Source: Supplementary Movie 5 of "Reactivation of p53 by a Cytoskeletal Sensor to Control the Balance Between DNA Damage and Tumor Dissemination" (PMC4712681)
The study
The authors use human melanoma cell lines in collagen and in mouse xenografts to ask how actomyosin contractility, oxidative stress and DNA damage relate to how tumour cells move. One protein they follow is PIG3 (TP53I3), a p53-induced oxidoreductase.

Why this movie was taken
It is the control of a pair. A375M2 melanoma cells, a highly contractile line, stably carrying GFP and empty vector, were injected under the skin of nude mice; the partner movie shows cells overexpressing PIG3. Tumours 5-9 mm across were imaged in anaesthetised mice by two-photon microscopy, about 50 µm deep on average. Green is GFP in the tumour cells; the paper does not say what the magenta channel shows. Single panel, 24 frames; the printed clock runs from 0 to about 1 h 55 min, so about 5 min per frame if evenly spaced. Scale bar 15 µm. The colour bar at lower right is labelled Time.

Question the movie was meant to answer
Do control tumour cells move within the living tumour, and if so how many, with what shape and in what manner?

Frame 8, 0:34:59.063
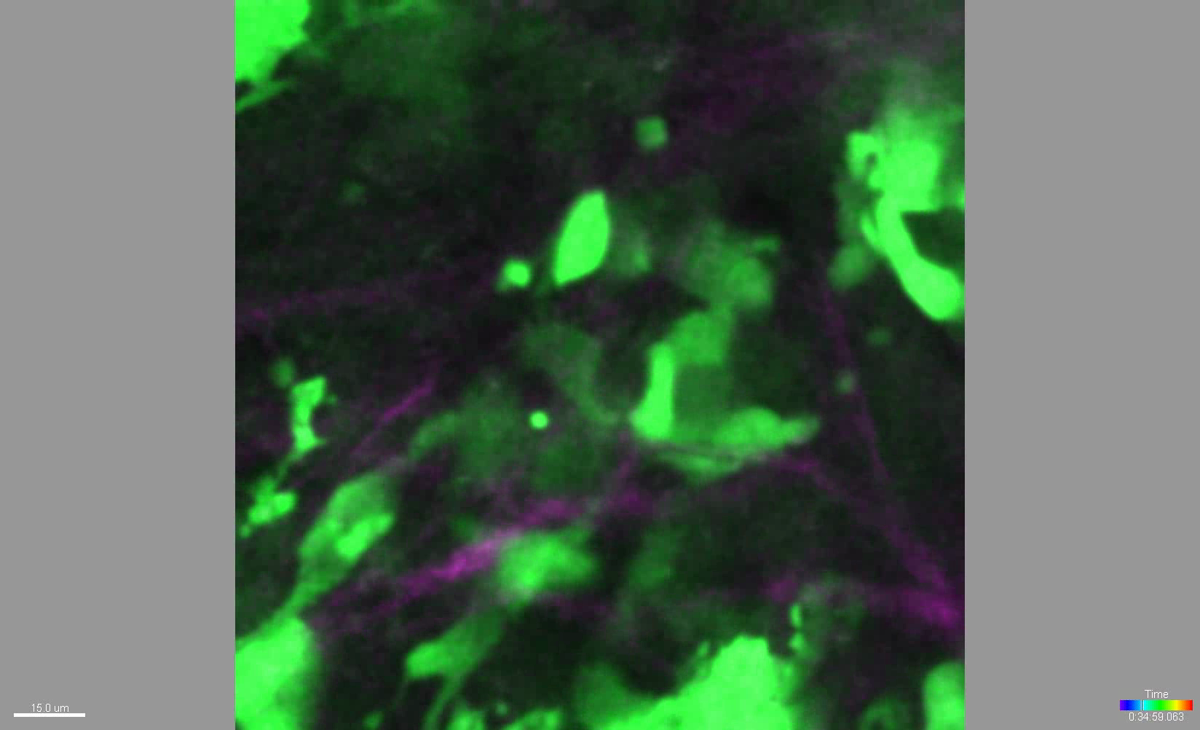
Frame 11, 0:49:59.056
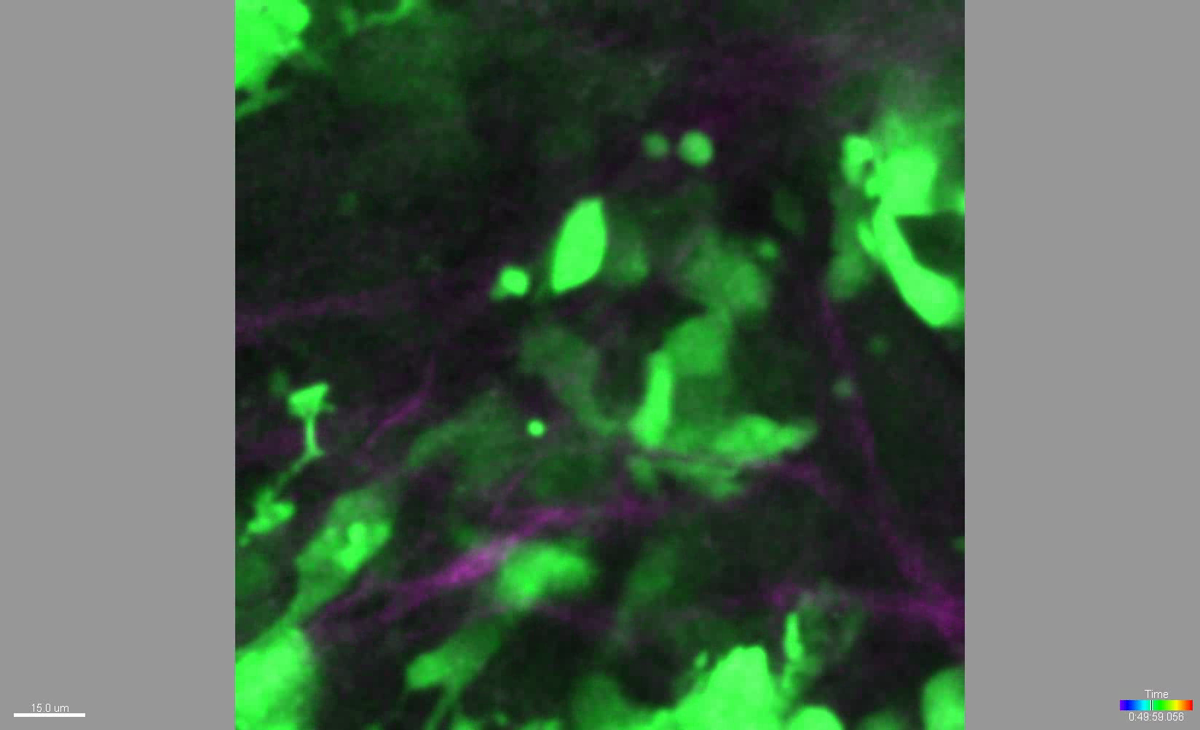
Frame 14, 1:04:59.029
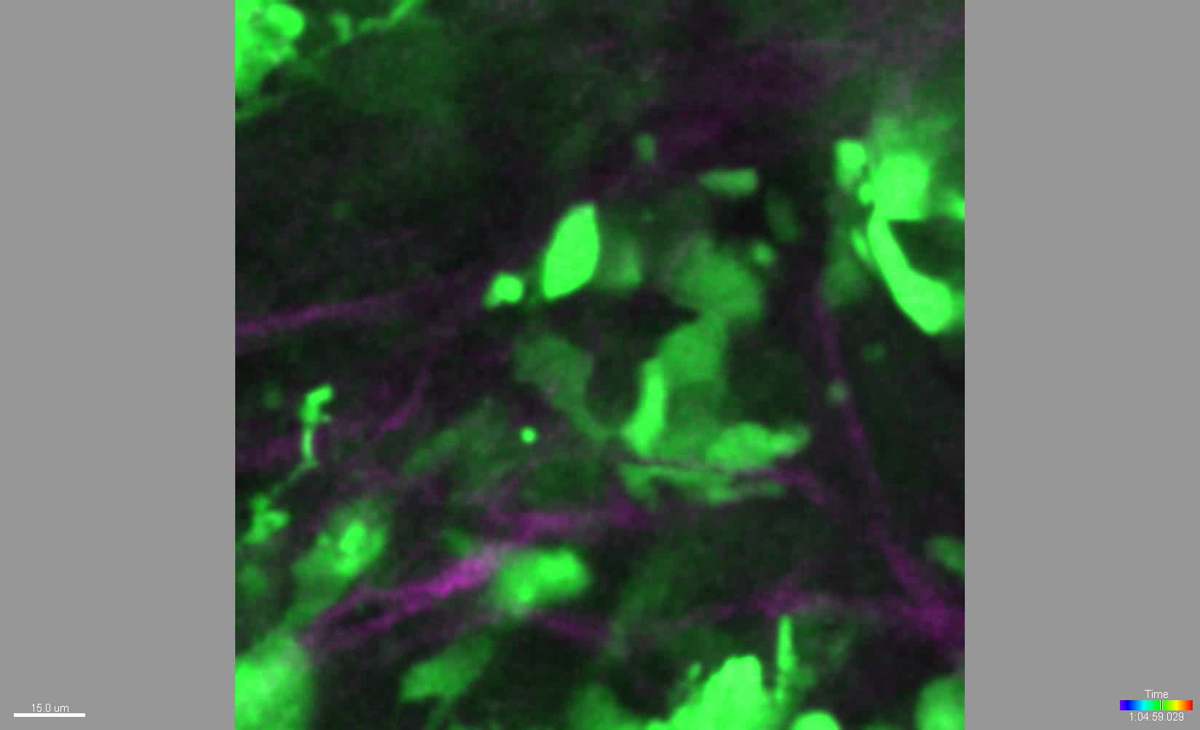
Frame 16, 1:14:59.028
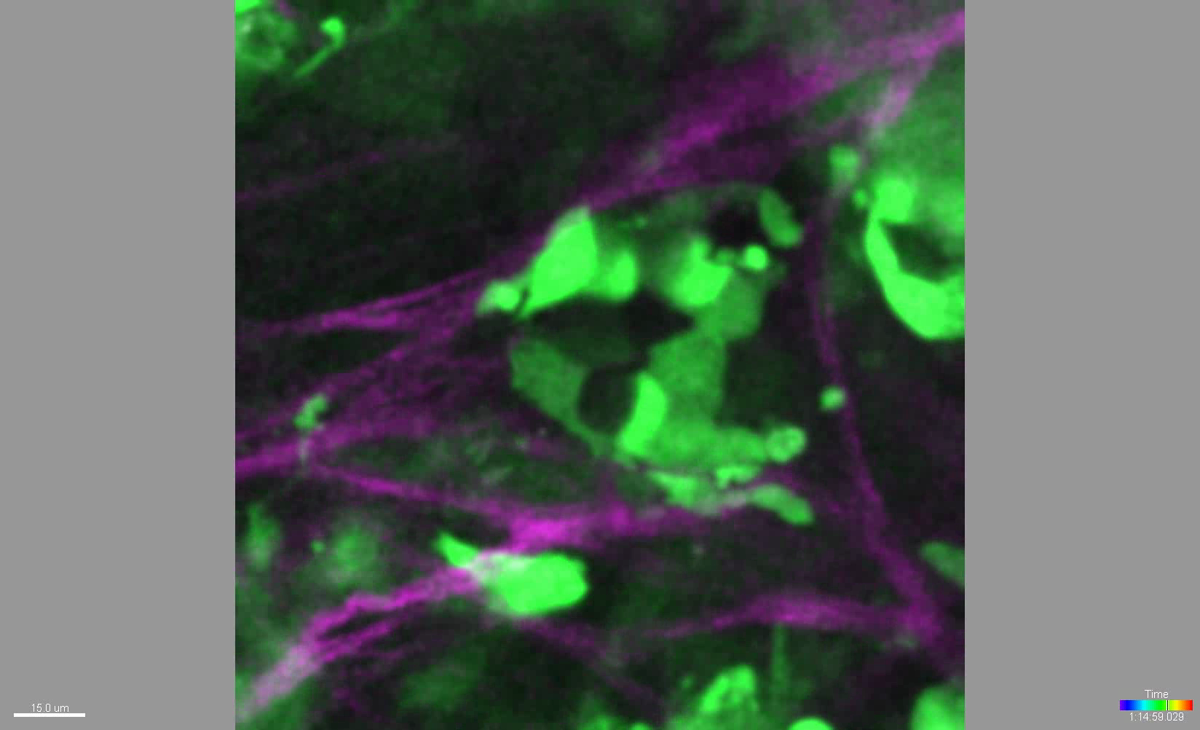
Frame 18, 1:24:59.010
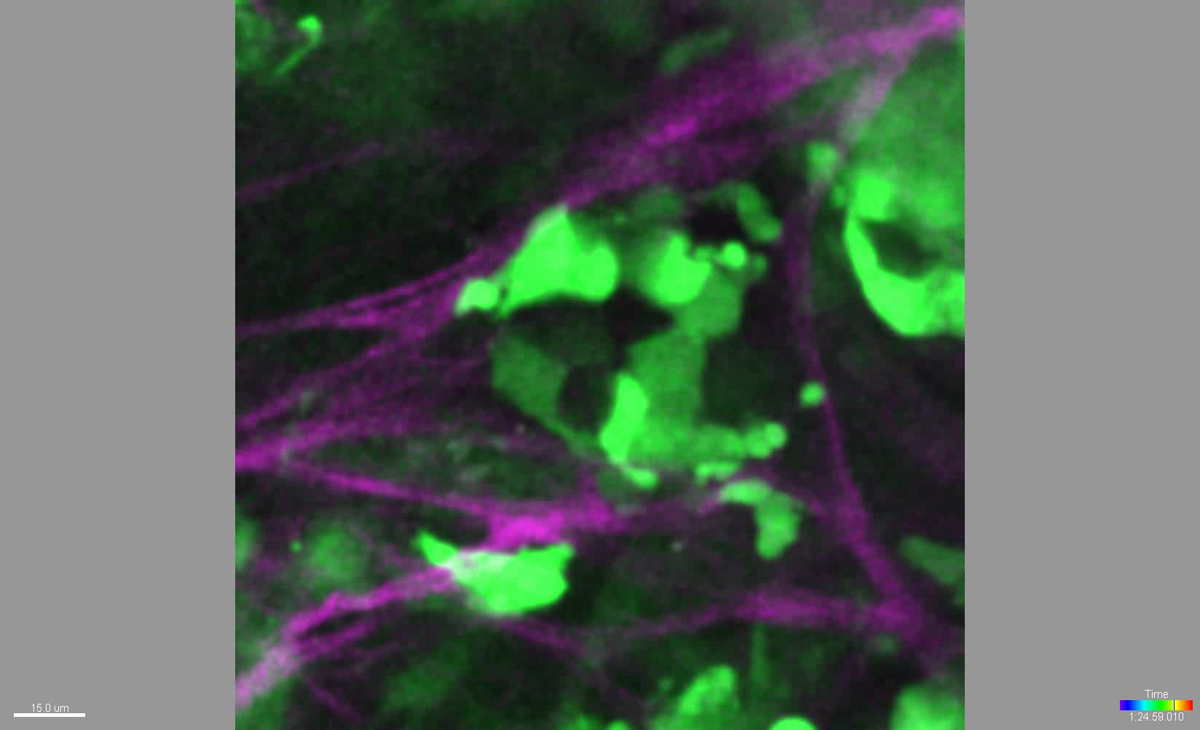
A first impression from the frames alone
The travellers are much smaller than the anchored tumour cells, so they may not be ordinary whole tumour cells. Seen: the travelling bodies are mostly about 4-8 µm wide and change between round, wedge and comma, while cells of about 20 µm stay put. Their GFP looks fairly even, not clearly granular. Inference: they could be cells cut in section, motile anucleate fragments shed by contractile cells, or host phagocytes carrying tumour GFP. Even signal leans toward tumour cytoplasm, but saturation and resolution limit this. If they are fragments or host cells, counting them would overstate tumour cell motility.

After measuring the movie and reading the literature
Small moving bodies in tumour: cells or pieces?
The green bodies that move through this living melanoma do look smaller than whole melanoma cells (none of the four followed clearly reached full cell size), but thin optical sections can explain this, and one green channel cannot tell tumour cells, cell fragments and host cells apart.

What cannot be tested comes first: with one GFP channel, no nuclear or host label and no depth stack, this movie cannot say what the small movers are.

In this A375M2 tumour, small green bodies pass cells that barely move. They change place relative to neighbours by more than tissue drift. I followed four free movers over several frames. None clearly reached the roughly 100 µm² section expected of a rounded cell of this line, about 11 µm across in Movie 3. The largest, B, covers 76 µm² at frame 21; A reaches 52, D 30 and C 22. My first report gave B a length of 20 µm. That outline probably joined two touching bodies, because a dim body remains at the rim after the traveller leaves. I withdraw it.

The small size is therefore real in the plane of view, but the contrast with 'anchored cells' is less clean. Three small bodies stay put, and several large anchored outlines merge cells.

Thin section remains the best guess for A and B, at about even odds. B falls from 76 to 33 µm² in one step, and focus visibly shifts. Body F slides out beside an anchored group and rounds to about 10 µm, one case of a near-cell-size body appearing first as a bulb. Against this, even the largest mover has about half the volume of a culture cell. C stays about 5 µm in five of five frames, which some 12% of random slices would give.

For C, D and E the alternatives stay open. Macrophages are abundant at such tumour edges, but the movers' GFP looks even; the granule test is weak. Vesicles up to 10 µm are known from blebbing cancer cells, but I saw no shedding of C, D or E.

The paper shows these bodies. Figure 7A uses this field and colours them as motile cells. Its rule is 10 µm or more for at least 20 minutes, with no size or nuclear test in the passages read. I did not view the Supplementary Figure 6 image, only its legend. Any overcount is possible but unmeasured.

Movie 6 is too crowded to be a negative control, and 9 of 23 automatic detections in Movie 5 coincide with a focus step. The two scale bars differ by about 20%; the figure's would make the movers smaller still.

Conclusion: small size partly confirmed; identity undetermined; the movers themselves are already in the paper.

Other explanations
1. Host cells carrying tumour GFP or autofluorescent, about 25%. For: A, C, D have leukocyte-like size (4.6-7.4 µm sphere equivalent; leukocyte size is general knowledge); A375M2 xenograft fronts in SCID mice are rich in F4/80+CD206+ macrophages (PMC6370915). Against: even, near-saturating GFP in C and D; no separate colour signature. Both tests are weak after display rendering and saturation. No host marker.
2. Motile anucleate tumour fragments, about 15% for at least one of C, D, E. For: C at about 50 µm³, bright, tailed then round. Against: 0 shedding events seen for C, D or E; F moves out but is about 10 µm. No nuclear label, and free GFP usually fills nuclei, so even signal does not show that a nucleus is missing. Vesicles of 1-10 µm are known from blebbing cancer cells (PMC4484459), without own migration in the passages read.
3. Passive debris or apoptotic bodies, about 5%. Against: A and C change shape; A travels 19 µm net; the round dot (3.5-3.9 µm) moves only 2.7 µm over frames 2-7.
4. Focus or drift alone, about 5% overall; unlikely for A and B, quite possible for single-frame bodies such as E and the frame 22 appearances.

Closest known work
Nearest: PMC4712681 (source; passages and Fig. 7 opened): same bodies, read as motile amoeboid tumour cells. Left as new: only the question whether the smallest are whole cells, not an answer.
PMC4484459 (passages opened): large oncosomes, 1-10 µm, shed by blebbing prostate cancer cells, with LO-like features in lung metastases; same size range, no self-propelled migration in passages read.
PMC6370915 (passages opened): macrophages enriched at A375M2 invasive fronts; supports the host rival, no GFP transfer in passages read.
PMC4522647 (passages opened): A375 leader blebs joined to the body by a narrow neck; no free fragments in passages returned.
PMC13419584 (preprint, passages opened): motile anuclear neutrophil cytoplasts in mouse lung; host cell, not melanoma.
PMC4651903 (keyword read, no match). PMC13696780, PMC10093843: listings only.
From memory, untested: motile tumour cytoplasts in lung; searches did not return that paper.

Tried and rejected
B at 20 µm as whole-cell evidence: rejected on rechecking, probably two touching bodies. Colour separation for host autofluorescence: no clear excess, weak test. Texture test for granules: weak, ranges nearly touch; one mover disc misplaced and discarded. Automatic counts in Movie 6 as a control: field crowded and saturated; Movie 5 counts inflated by a focus step. Linking C, D and E: unsafe at 5-min steps. Merged anchored clusters as size standard: rejected for Movie 3 cells, a different setting.

